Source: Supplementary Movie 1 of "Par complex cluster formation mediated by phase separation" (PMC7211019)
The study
The authors study the Par polarity proteins Par3, Par6 and aPKC. They ask how these proteins come to be concentrated locally in cells, using Drosophila neuroblasts, purified proteins and cultured mammalian cells.

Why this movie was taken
It follows the proteins over time in living COS7 cells made to co-express two tagged mammalian proteins: GFP-Par3N (a truncated rat Par3 with the N-terminal domain and the three PDZ domains) and mCherry-Par6β (full-length mouse Par6β). GFP reports where Par3N is, mCherry where Par6β is. The movie is a single greyscale panel; which of the two channels it shows is not stated. No drug treatment is mentioned. There are 60 frames. The printed clock runs from 00:00 to 09:50, which would be about 10 clock units between frames if evenly spaced; whether it reads hours:minutes or minutes:seconds is not stated. No scale bar is visible in the first and last frames.

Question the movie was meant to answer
How is the fluorescent protein distributed within the cell, and does that distribution change over time?

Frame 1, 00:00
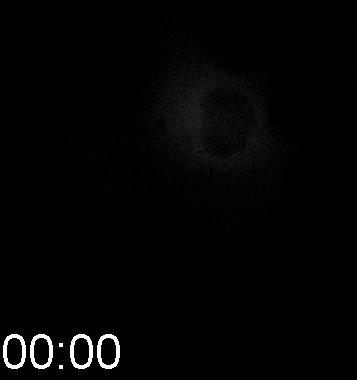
The tagged polarity protein is still scarce and dispersed through the cytoplasm of a single COS7 cell, with no visible local concentration. Its faint haze surrounds a darker oval, almost certainly the nucleus, and fades toward the thin periphery. The stronger perinuclear signal probably reflects thicker cytoplasm there rather than recruitment to a structure. The smooth haze suggests protein that is soluble or in assemblies too small to resolve, though at such low signal small clusters could be missed. Neither the plasma membrane nor any spot stands out.

In polarized cells such as neuroblasts, Par3, Par6 and aPKC gather at one cortical domain and help set the cell's axis. From other work, Par3's N-terminal domain self-associates into oligomers, while its PDZ domains bind partners including Par6. Par3N keeps both modules, so each chain could link to other Par3N chains and to Par6β, potentially building a multivalent network. COS7 cells lack obvious apical-basal polarity, so they offer a setting for asking whether these two proteins can concentrate themselves without that organized cortex.

The movie tests whether this even distribution persists or breaks into dense assemblies, perhaps as expression rises. Because the channel is unspecified, the signal could report Par3N or Par6β.

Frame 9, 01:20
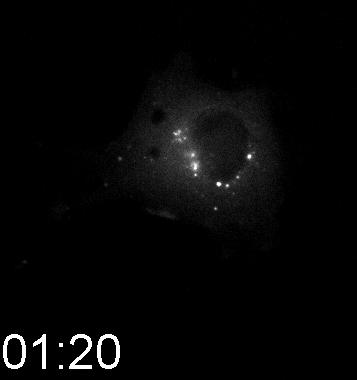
The tagged protein has begun condensing from a dispersed cytoplasmic pool into discrete assemblies. The diffuse pool brightens first, which probably reflects continued synthesis and fluorophore maturation. Faint puncta appear around the nucleus by about 00:40, are distinct at 00:50, and outshine the cytoplasm by 01:10. Haze followed by many spots in quick succession is what a concentration threshold would produce: above it, Par3N self-association and PDZ binding to Par6β could link chains into a dense phase that coexists with the remaining dilute pool.

Most assemblies lie along one side and the lower rim of the nucleus, with only a few farther out. Thicker cytoplasm there may favour nucleation, or microtubule transport may gather them. From 01:10 to 01:20 the loose group beside the nucleus consolidates into fewer, brighter clumps, consistent with growth, clustering or fusion, though no individual merger is resolved. Recruitment to perinuclear vesicles or solid aggregation remains possible; appearance alone does not establish liquid droplets.

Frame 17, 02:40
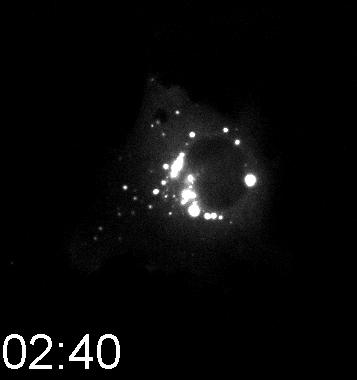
The assemblies have passed from nucleation into growth and coarsening, drawing more of the tagged protein into a few large bodies. The lone body on the far side of the nucleus enlarges steadily while staying round, as expected if its surface keeps capturing soluble protein. By 01:50 a second crop of tiny puncta lines the upper nuclear rim; by 02:30 only a few larger ones remain there. Small assemblies therefore probably coalesce or lose protein to bigger neighbours, though some may simply have left the focal plane.

Round outlines favour liquid-like condensates over rigid aggregates, but the clusters beside the nucleus stay lumpy and one is elongated at 02:40. These could be crowded, unfused droplets or slowly relaxing, viscous ones. The cytoplasmic haze does not rise with them and looks slightly weaker by 02:40, consistent with a dilute pool held near saturation while added protein enters the dense phase; saturated spots prevent measuring that partition.

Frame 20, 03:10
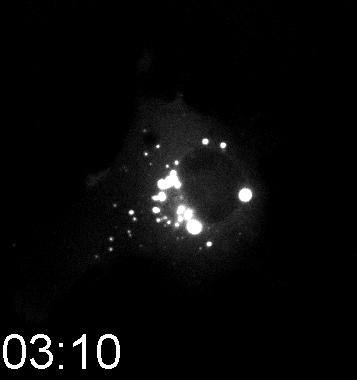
The assemblies now appear to coalesce the way liquid droplets do. At the lower nuclear rim, a large body with a row of small neighbours at 02:40 touches what looks like the merged product of two of them at 02:50. By 03:00 a single larger, round body occupies the spot. Contact followed by rounding within about one frame suggests surface tension reshaping a dense phase whose Par3N and Par6β contacts can break and re-form. Molecular exchange itself is not measured.

Contact does not guarantee fusion: two bodies on the upper rim abut at 02:50, then separate again, perhaps because they lie at different depths. The elongated cluster beside the nucleus changes shape in every frame, and the one below it partly resolves into separate bodies by 03:10. This favours crowded, mobile droplets over rigid aggregates, probably jostled by cytoskeletal motion and the cell's own movement. The isolated body across the nucleus stays round and gains about a quarter in outlined area from 02:40 to 03:10 with no visible partner, consistent with steady growth by capturing soluble protein, although saturation makes its outline an imperfect measure.

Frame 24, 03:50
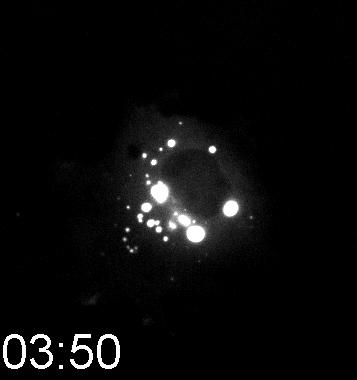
The droplets beside the nucleus are now fusing into fewer, larger bodies, which strengthens the case for a liquid-like dense phase. The lobed cluster compacts by 03:20 and becomes one nearly round mass by 03:40, although a small knob remains. Just below it, a two-lobed body rounds up over about three frames. This relaxation is slower than the earlier merger, perhaps because of viscosity, larger size or incomplete contact. At the lower rim, a small satellite disappears as the large body elongates at 03:20, and the body is rounder at 03:30. Capture is likely, but loss of focus cannot be excluded.

The cell is probably remodelling too: peripheral protrusions fade or shift, and the outlying puncta draw closer to the nucleus. Cytoskeletal flow or transport could thus increase droplet encounters. Motion does not always bring them together, since the upper-rim pair separates and the isolated body moves along the nuclear edge. New small contacts persist, so coarsening is still incomplete.

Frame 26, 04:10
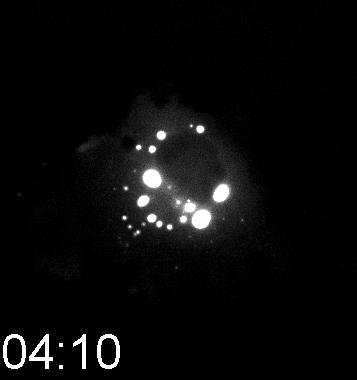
The droplets keep fusing, and their shapes now recover fast enough to support a liquid dense phase. The mass beside the nucleus is drawn out and lumpy along the nuclear edge at 04:00, just as two small puncta above it disappear, probably by joining it; by 04:10 it is one smooth, nearly round body. Its renewed lobing suggests that the compaction I described at 03:40 was partly overlap or incomplete fusion. Below it, a droplet touches a smaller neighbour at 04:00, and by 04:10 a single smooth ellipse replaces both, as if caught still relaxing. A tiny upper-rim punctum also closes on a droplet and is gone by 04:10.

Again, contact is not always fusion: the large lower-rim droplet and its neighbour appear joined at 04:00 but distinct at 04:10, perhaps because they lay at different depths. The isolated droplet lengthens with no visible partner, so pressure from the nucleus or cytoskeleton may be deforming it, although a hidden merger is possible.

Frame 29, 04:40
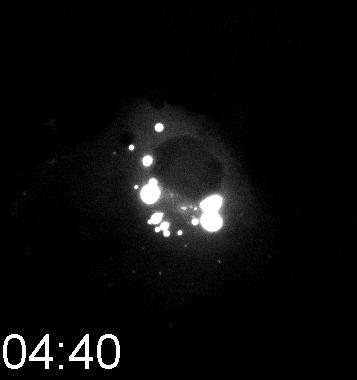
The droplets are converging on the lower side of the nucleus, and these encounters feed further coalescence. Droplets on one flank appear to travel down along the nuclear edge, the lowest becoming a knob on the large mass by 04:40. The formerly isolated droplet descends on the opposite flank and already meets the lower-rim body at 04:20. These opposite paths argue against nuclear rotation alone; cytoskeletal transport, flow or cell-shape change probably contributes.

At the lower rim, a smaller neighbour is drawn into a tapered bridge by 04:30, as expected of fusion in progress. By 04:40 the lower lobe is round but the upper one is tapered, so which droplet received that material is unclear, and saturation hides whether the two lobes have fused. The ellipse seen at 04:10 rounds by 04:20, supporting relaxation, although it later deforms as nearby puncta crowd against it. Two of the flank droplets touch at 04:20 and separate by 04:30, and the lower of them is probably the one that then reaches the large mass, so contact still does not guarantee fusion.

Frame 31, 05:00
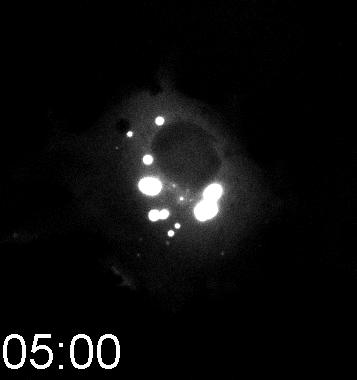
The droplets are now absorbing their small neighbours, and the larger bodies deform and begin to relax after each capture, as a liquid dense phase should. Beside the nucleus, a small punctum reaches the large mass by 04:50, opposite the knob already attached; by 05:00 both protrusions have given way to one smooth ellipse, probably still rounding. At the lower rim, another droplet docks as a knob at 04:50 and is gone by 05:00, leaving the lower lobe bulging toward the contact side. Below the nucleus, an irregular droplet and its satellite become one round body by 04:50, which then touches the next droplet.

The tapered upper lobe at the lower rim rounds by 04:50, so it probably received the bridging material whose destination was unclear. The waist between the two large lobes persists, however, suggesting slow fusion or overlap at different depths. The three upper-flank droplets stay separate and round, so encounters still seem to limit coarsening.

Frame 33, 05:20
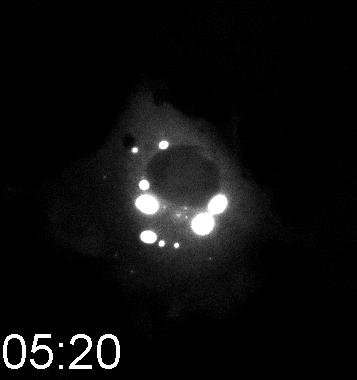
The droplets continue to merge and relax, though contact can precede fusion. The pair below the nucleus, close at 04:50 and joined at a clear waist by 05:00, keeps that waist through 05:10 and is one smooth ellipse by 05:20. A delay followed by rapid merging suggests that joining was the slow step, perhaps because cytoplasm or a membrane lay between them or they met at different depths. The large lower-rim droplet, stretched on one side at 05:10, is almost perfectly round by 05:20, as surface tension would produce.

Its contact with the large droplet above narrows to a thin neck, so these two have stayed in apparent contact since 04:20 without fusing; adhesion, a slow-draining layer between them or overlap in depth could each explain the delay. The ellipse beside the nucleus rounds by 05:10 but lengthens again by 05:20 as its upper neighbour closes in, possibly under pressure from surrounding cytoplasm. Faint puncta persist along the lower nuclear rim.

The dilute pool is changing too. Roughly level since 02:40, it has brightened since about 04:40 and is about 40% above its 04:30 level by 05:20. The dark, protein-excluding compartment near the nucleus stays dark, so droplet glare cannot account for most of the rise, which probably reflects continued synthesis of the tagged protein.

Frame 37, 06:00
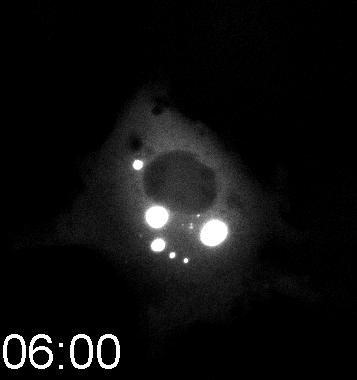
Three droplet pairs fuse almost together, cutting the conspicuous bodies from nine to six and giving the movie's clearest evidence so far for a liquid dense phase. At the lower rim, the thin neck widens by 05:30, its waist fills at 05:40, and one ellipse at 05:50 rounds further by 06:00, ending a contact that began at 04:20.

Beside the nucleus, the flank droplet joins the large mass by 05:40, passes through a pear shape and is round by 06:00. The small upper pair, apart until now, closes in and goes from dumbbell to nearly round between 05:40 and 05:50. Larger pairs take longer to relax, as expected when surface tension works against viscosity, although frame spacing limits timing. Two small droplets below the nucleus and the faint puncta persist, probably because they have not yet made a productive contact.

The dilute pool keeps rising and by 06:00 is nearly twice as bright as at 04:30. A pool clamped at one saturation level would not do this, but two-component condensates need not clamp it: in models, a partner in excess accumulates outside the dense phase (PMC8289413). That could be happening here, though the unspecified channel and unknown protein ratio leave it a guess.

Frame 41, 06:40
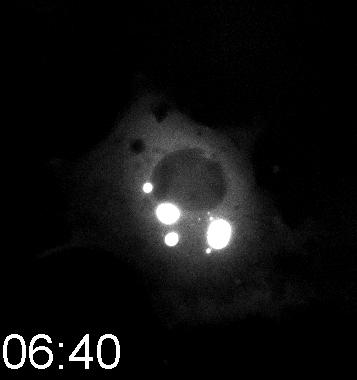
The droplets continue to coarsen by capturing small neighbours, with one complete fusion taking the conspicuous bodies from six to five. Below the nucleus, the nearer small droplet closes in by 06:10, docks as a knob at 06:20, and a single round body remains at 06:30. Its host barely grows, as expected when so small a volume is added. The other small droplet drifts away, then reaches the underside of the large lower-rim droplet by 06:40, where it stays a distinct knob, so fusion is not yet shown.

That large droplet is nearly round at 06:10 but stretched along a new axis at 06:20, with no visible partner large enough to explain it. It shortens only partly by 06:40. Cytoskeletal or cytoplasmic forces are probably deforming it faster than surface tension can restore it. The upper-flank droplet slides down the nuclear edge toward the large mass, making another encounter likelier, while faint puncta persist between the two largest droplets.

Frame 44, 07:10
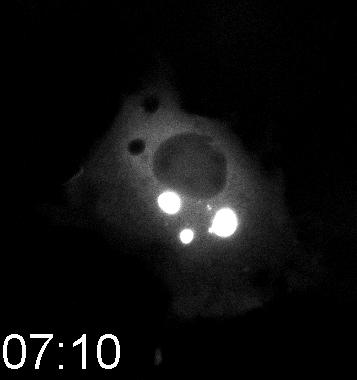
The upper-flank droplet completes its journey down the nuclear edge and fuses with the large mass, cutting the conspicuous bodies from five to four. Its contribution shows as a blunt shoulder at 06:50 and is gone by 07:00, when the host is nearly round, so surface tension still reshapes the dense phase quickly even this late in coarsening. The slight stretch at 07:10 probably reflects local forces.

The large lower-rim droplet, still elongated at 06:50, relaxes by 07:00, as expected if its earlier stretching was a temporary deformation. Its small satellite moves from the underside to the flank, where it is still a distinct spot at 06:50 and by 07:10 shows only as a small knob on the outline. Contact or overlap in depth would look like this as readily as partial capture, so fusion is not shown.

The droplet below the nucleus moves away from the large mass and toward the lower-rim droplet without touching it, and a few rim puncta remain. Encounters thus still seem to limit further coarsening.

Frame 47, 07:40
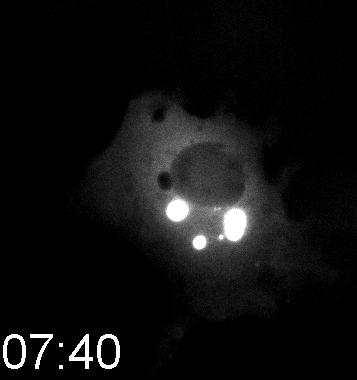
Coarsening stalls over this interval: no droplets fuse, and the small satellite separates from the large lower-rim droplet. It remains a tapered knob through 07:30, but by 07:40 it is a distinct round body with a narrow gap. It therefore probably only touched or overlapped its host, although pinching off cannot be excluded. An interface that resists fusion, or separation in depth, could explain its long contact without merger.

The mass beside the nucleus relaxes from slightly oval to round by 07:30, as surface tension predicts. The large lower-rim droplet instead lengthens progressively without a visible partner, so local cytoplasmic or cytoskeletal forces probably stretch it.

A dark, protein-excluding compartment, probably a vacuole, moves down the nuclear flank and comes to abut the nucleus. Droplets travelled this way earlier, so their movement probably reflects general cytoplasmic remodelling rather than droplet-specific transport. The cell's upper edge also retracts and reshapes.

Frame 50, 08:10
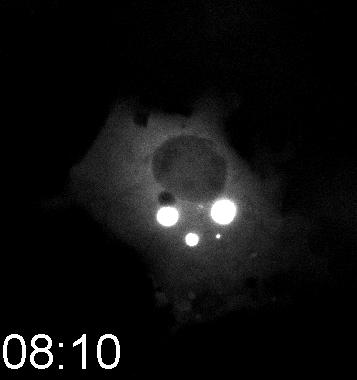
The large lower-rim droplet recovers its round shape without fusing, showing that its earlier stretching was reversible. Its long ellipse tilts and shortens slightly at 07:50, is nearly round by 08:00 and round by 08:10. Surface tension could restore a liquid dense phase this way once the deforming force weakens, though an elastic gel could also recoil, and a change in the droplet's orientation could contribute. The nucleus rounds too as the cell reshapes, so relief of surrounding stress is plausible.

The vacuole-like compartment meanwhile slides around the nuclear edge and comes to sit between the nucleus and the other large droplet. That droplet is still close to round at 08:00, with the compartment off to one side, and its facing side flattens by 08:10 once the compartment lies directly against it. The timing suggests that the compartment squeezes the droplet.

Coarsening remains stalled, with four conspicuous bodies. The satellite nearly touches the lower-rim droplet at 07:50, then the gap widens as the larger droplet's near end draws back, so it is not captured in this interval.

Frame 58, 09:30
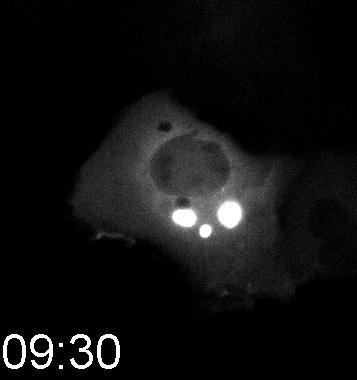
Coarsening probably resumes with loss of the last bright satellite, leaving three conspicuous droplets. The satellite still lies separate beneath the large lower-rim droplet at 08:20, comes right up to its surface at 08:30 and is gone by 08:40, when its host is nearly round. Approach followed by disappearance makes fusion likely, though the merger itself falls between frames and loss of focus remains possible.

The remaining droplets draw together beneath the nucleus, with the medium one nearing the droplet beside the vacuole-like compartment. They stay distinct through 09:30, so close approach alone is not enough for fusion.

The compartment moves with its neighbouring droplet, which alternately lengthens and partly rounds before its facing side is most strongly flattened at 09:30. This strengthens the case for a deformable dense phase being squeezed by its surroundings. The cell edge keeps remodelling; a bright rim at its lower margin at 09:30 is probably a ruffle or fold, not established cortical recruitment. A dim neighbouring cell also becomes clearer, its diffuse signal rising around a dark, nucleus-like oval without conspicuous droplets, as expected if it is expressing the protein later.

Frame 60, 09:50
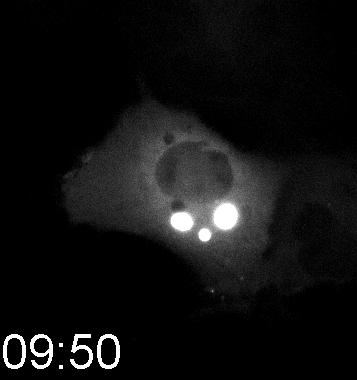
The three droplets end the movie still separate, so their close approach has not led to fusion. The droplet beside the vacuole-like compartment goes from flattened at 09:30 to a fuller, rounder oval by 09:50, although the two still abut. It probably rounds up as the squeezing eases, as a deformable, liquid-like phase would. The largest droplet stays slightly oval throughout.

The bright lower rim is gone by 09:40 and fainter irregular signal appears along another edge at 09:50, which supports a transient ruffle or fold over stable cortical recruitment.

Over the whole movie, the tagged protein goes from a dispersed pool to many puncta, then to a few large cytoplasmic droplets that coexist with a dilute pool brighter than before. Fusion and rounding favour phase separation. Par3N self-association and Par6β binding are the likely links, but one unspecified channel in one cell cannot show which of them is needed, that both proteins share the droplets, or that their molecules exchange.

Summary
Par3N can self-associate through its N-terminal domain, and its PDZ domains can bind Par6β, so the two proteins could build a multivalent network that separates from the cytoplasm. At 00:00 the tagged protein is scarce and dispersed. The pool brightens, probably through continued expression, and puncta appear around the nucleus from about 00:40, as expected once a concentration threshold is crossed. A rise this slow suggests that the clock reads hours:minutes, although it does not say so. Droplets then grow by fusion and probably also by capturing soluble protein: the isolated droplet roughly doubles in outlined area from 02:40 to 04:10 with no visible partner. Many small droplets surround a few large ones at 03:50. Between 05:20 and 06:00 three pairs merge and begin rounding, cutting nine conspicuous bodies to six. Four remain at 07:10 and three from 08:40. Rounding after fusion, and recovery after stretching (08:10) or squeezing by a vacuole-like compartment (09:50), favour a viscous liquid over a rigid aggregate. Coarsening slows late, probably because few droplets remain and contact does not guarantee fusion. No stable cortical domain forms.

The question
The movie answers this clearly for the protein it shows, in one cell. The protein starts diffuse in the cytoplasm (00:00), becomes many perinuclear puncta and droplets (01:20 to 03:50), and ends as two large and one medium cytoplasmic droplet alongside a diffuse pool (09:50). The nucleus holds weaker diffuse signal and no evident droplets. Frames from 05:20 to 06:00 show best that fusion contributes to the change.

The mechanism is answered only partly: the unspecified channel cannot show that Par3N and Par6β share droplets, and this movie includes no single-protein control or untruncated Par3. The paper's other movies help. In COS7 cells co-expressing both proteins, one bleached droplet regains about 80% of its lost GFP-Par3N signal in a minute and a half, and one bleached GFP-Par6β droplet about 60% in just over a minute, so both proteins exchange with the surroundings. Purified Par3N also forms fusing droplets without Par6β, and overexpressed N-terminal fly Par-3 makes large spherical bodies in oocytes (PMC5583741), so Par6β may tune the process rather than be strictly required.

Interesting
1. The diffuse cytoplasmic pool stays level, or dips, while droplets grow from 01:20 to about 04:30, then nearly doubles by 06:00 while the largest droplets stop growing. The early part fits a pool held near saturation; the later part does not. Two-component condensation need not fix that level, and models show a partner in excess building up outside the dense phase (PMC8289413). I am confident of the rise, because the protein-excluding compartment stays dark as it begins, but not of its cause; cell thickness could contribute. Calibrated, unsaturated imaging of both channels could test it.

2. A dim neighbouring cell brightens gradually, with a darker, nucleus-like oval clear by 08:40, yet has no conspicuous droplets at 09:50. Its signal then is well under half that of the main cell's perinuclear haze when the first puncta formed, so it may still lie below the condensation threshold. Confidence is low, with one faint, partly visible cell. Scoring droplets against expression of each protein in many cells would test it.

3. The two large lower-rim droplets stay in apparent contact from 04:20 to 05:20, then fuse and begin rounding by 05:50. A membrane, cytoskeleton or interfacial layer may delay joining. Purified Par3N/Par6β droplets in the paper's in vitro movie also touch before joining and are still pear-shaped nine minutes later, so a viscous or partly gelled dense phase could slow rounding without any cellular barrier, although droplets there may be held by the glass. I am confident of the delay but not its cause, since depth overlap remains possible. Fast three-dimensional imaging with membrane and actin markers, plus cytoskeletal disruption, could distinguish these.

